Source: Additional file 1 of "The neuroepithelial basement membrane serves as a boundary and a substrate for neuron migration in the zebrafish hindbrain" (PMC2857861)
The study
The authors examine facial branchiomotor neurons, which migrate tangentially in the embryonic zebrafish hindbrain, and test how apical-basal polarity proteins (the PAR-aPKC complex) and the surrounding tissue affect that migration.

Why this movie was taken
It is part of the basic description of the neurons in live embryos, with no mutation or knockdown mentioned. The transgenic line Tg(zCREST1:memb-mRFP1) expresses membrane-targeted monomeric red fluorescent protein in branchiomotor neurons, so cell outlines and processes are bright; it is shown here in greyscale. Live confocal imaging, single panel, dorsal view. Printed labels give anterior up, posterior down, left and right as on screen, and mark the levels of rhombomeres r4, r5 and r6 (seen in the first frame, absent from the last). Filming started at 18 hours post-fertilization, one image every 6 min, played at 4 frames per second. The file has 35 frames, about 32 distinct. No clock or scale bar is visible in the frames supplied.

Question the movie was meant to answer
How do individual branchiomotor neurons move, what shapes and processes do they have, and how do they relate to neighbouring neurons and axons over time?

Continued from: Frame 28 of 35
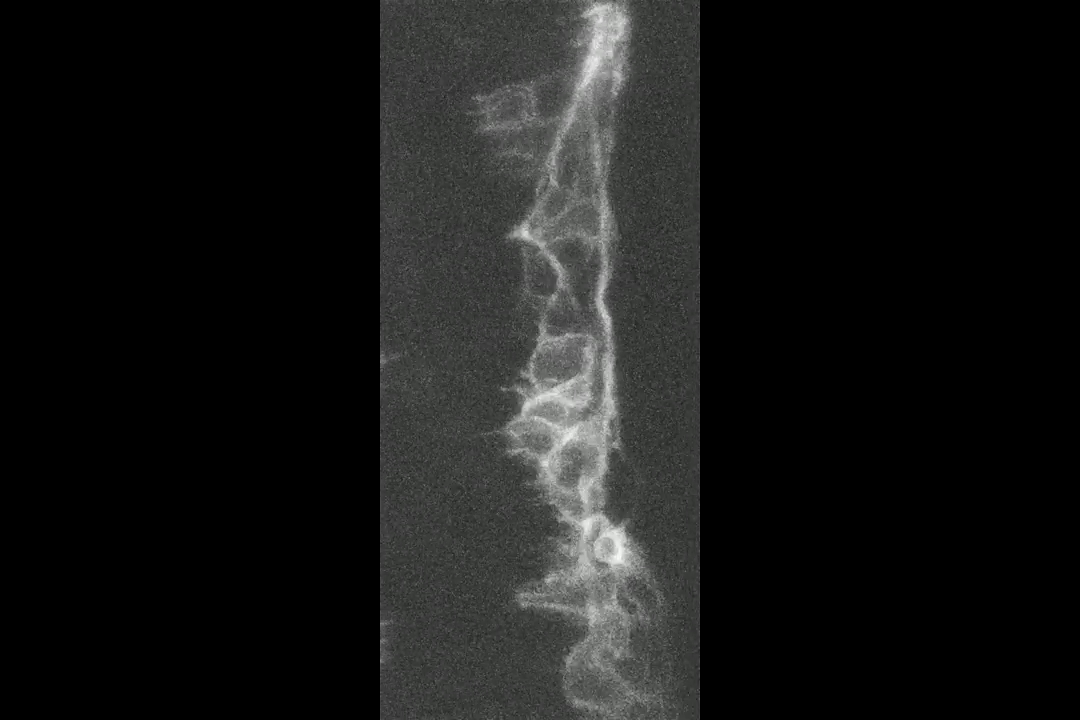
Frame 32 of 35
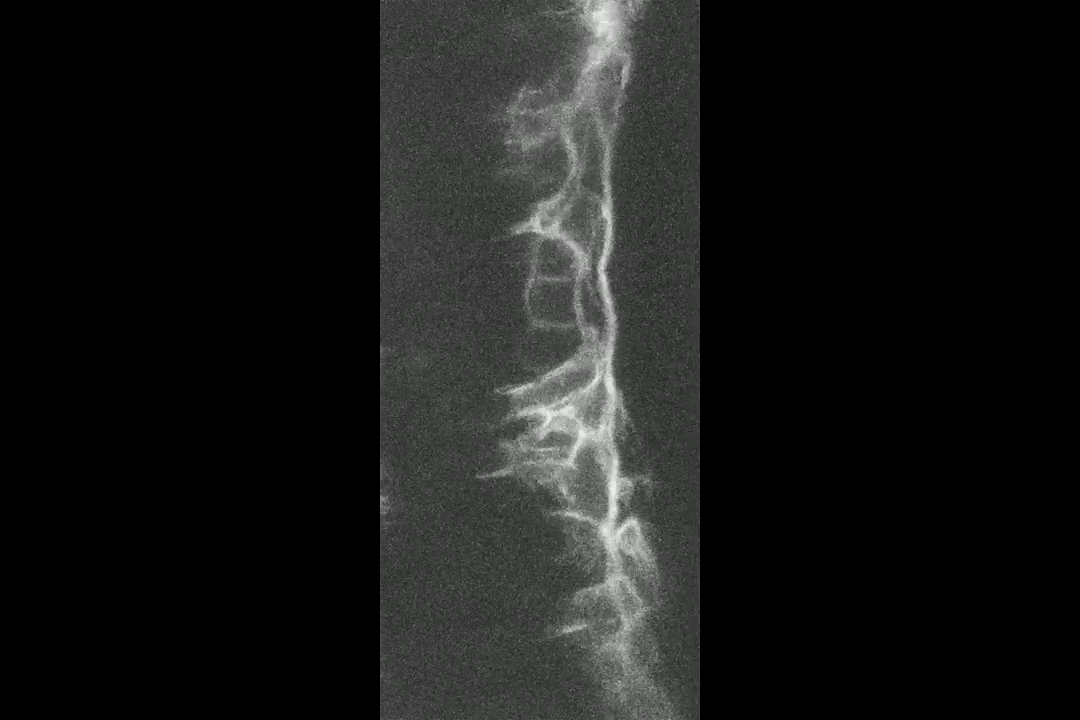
The neurons swing back from compact, rounded somata to long mediolateral shapes, while the axon-like fibre becomes one continuous bundle along most of the stream. The blocky neuron at the front of the cluster slants and thins stepwise over about 24 min into a narrow wedge, its tip pointing medially and its base against the fibre. Its followers send out similar spikes, so neighbours probably polarise in the same direction, though with little posterior advance. The round soma beside the fibre keeps its shape at first, then lengthens into a triangle.

Nearer r4, the curved strand that had run to the front of the medial neuron swings laterally until, within about 18 min, its bend meets or overlaps the bundle; it then lies close beside it. This fits a trailing axon zippering onto its neighbours, though several membranes may contribute. The somata it leaves on its medial side become a clearer row of boxes, by arrival or focus.

Bright membrane builds up behind the triangular soma and straightens into a link with the r6 cells, fitting axon bundling under tension, though a deeper focus could also reveal it. The ring-like cell stays lateral to this link and becomes a teardrop, without posterior advance. A long medial process in r6 shortens, and the rearmost soma is no longer distinct.

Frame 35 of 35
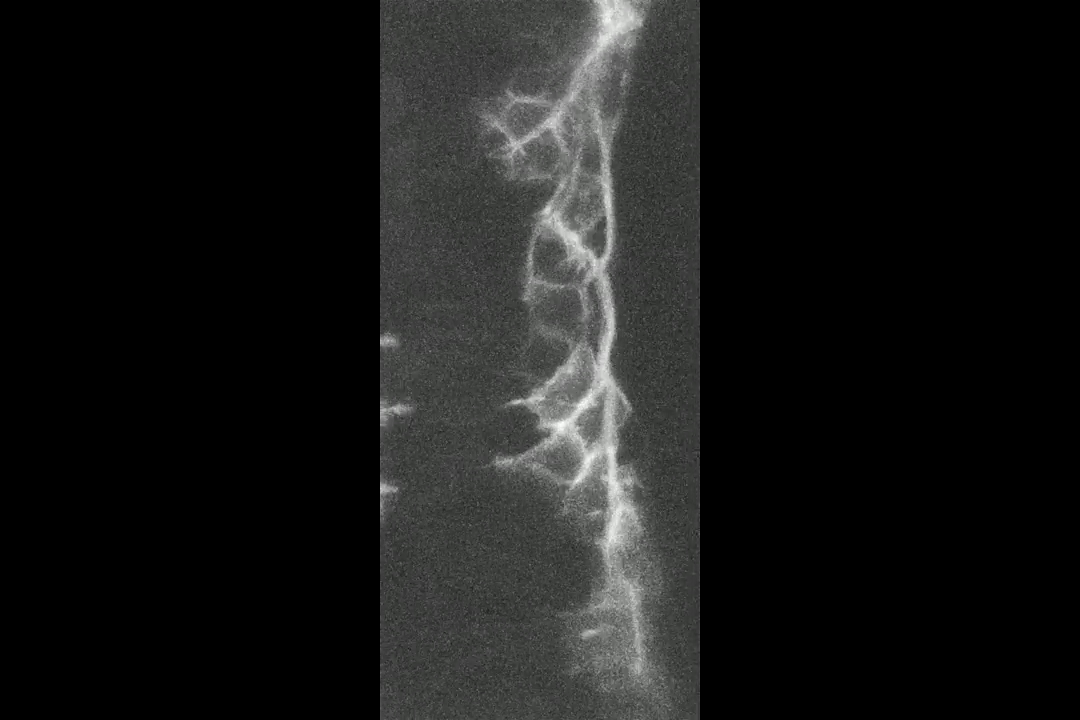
The neurons end the movie still exchanging shapes and contacts, with little posterior advance over these 18 min. In the cluster, the parallel medial spikes reorganise: the narrow front wedge frays at its tip, then broadens into a blocky soma with one short spike. Behind it, a neuron becomes a clear triangle whose long medial process sharpens, then shortens and blunts. Two closely spaced membranes between these cells draw together into one bright oblique border anchored at the fibre, probably as neighbours press tightly together, though overlap could contribute.

The axon-like bundle stays continuous and now runs as a thin line into the rear of r6, where somata are indistinct, as expected if departed neurons leave axons behind. Farther forward, the curved strand that already lay beside the bundle thickens into a bright oblique band fringed with fine processes where it meets it. Near r4, faint medial somata gain a bright, branched process that by the end runs into the r4 end of the bundle, possibly late-migrating neurons extending axons or newly in focus. Spikes from the opposite population also reappear, pointing toward this stream.

Across the movie, somata advance intermittently while contacts and mediolateral protrusions turn over faster.

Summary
Facial branchiomotor neurons move posteriorly from r4 through r5 and r6 in a chain of touching cells, extending trailing processes that are probably their axons. Allowing for the held opening image, the movie covers about 3 h, from 18 to roughly 21 hpf. At the start, angular somata lie beside a fibre along the lateral edge of the stream. By about 24 min, one neuron leaves the r5 cluster, and by about 42 min the pair anterior to it has followed by about half a cell length. Between about 60 and 85 min, neurons lengthen, form wedges and round up, rearmost somata leave the field, and one lateral r6 soma moves forward against the stream. Several r5 neurons advance together by about 100 min. Around 2 h, a medial soma moves back, trailing a thin strand toward r4, while the r4 end itself shifts forward, so part of that separation is drift or tissue stretch. In the last 40 min, somata advance little, but spikes and contacts keep changing, the strand swings onto the lateral fibre and the fibre becomes a continuous bundle. Neurons therefore move intermittently while their edges remodel almost every interval, probably through actin turnover, which this membrane marker cannot show. In other work, at a later stage, their filopodia last about 4 min on average (PMC4798406), less than one interval here.

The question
The movie answers this partly. It shows shapes and processes well: neurons switch between wedge, oval and block, mostly with mediolateral spikes (frames 1, 8, 18 and 35). Saltatory advance is convincing where neurons move relative to neighbours (frames 6–11 and 18–21). Neurons keep touching one another and the fibre, but individual borders form and dissolve (frames 14–18 and 28–35). Trailing processes are clearest in frames 18–24, and the bundle in frame 35. Because all neurons share one label, membranes overlap and focus may shift, it cannot firmly assign axons to somata, follow every neuron, or show whether contact with neighbours or axons drives movement.

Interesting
1. One advance followed loss of a medial spike (frames 6–8), and one neuron advanced while spreading medially (frames 18–21). In frames 11–14 a neuron lost its spike, then filled out along a stout posterior process present beforehand. Medial spikes may explore or anchor, while posterior processes lead. Confidence is low; tracking many sparsely labelled neurons with an actin reporter would test the timing.

2. The medial strand seen running toward r4 in frame 24 swings laterally, meets the lateral bundle by about frame 31 and thickens there by frame 35. Axons may be zippering together, or later neurons may be using an earlier axon as a track; in other work, ablating the first neuron or its trailing axon disrupts followers (reported in PMC5055392). Confidence is moderate for the new link and low for its cause; single-neuron labelling and laser cutting of the strand would separate these.

3. Neighbouring neurons point spikes medially together, and opposite-side neurons point toward them (frames 11 and 35). Yet other work on single neurons at a later stage finds filopodia in r5 and r6 mostly on the posterior side (PMC4798406); crowding, stage or the selection of long processes may explain the difference. A midline cue or mediolaterally aligned neuroepithelium could orient the spikes. Confidence is high for the orientation, low for its source; labelling neuroepithelial membranes, disturbing midline signals, or mosaically disrupting polarity in that tissue would help.

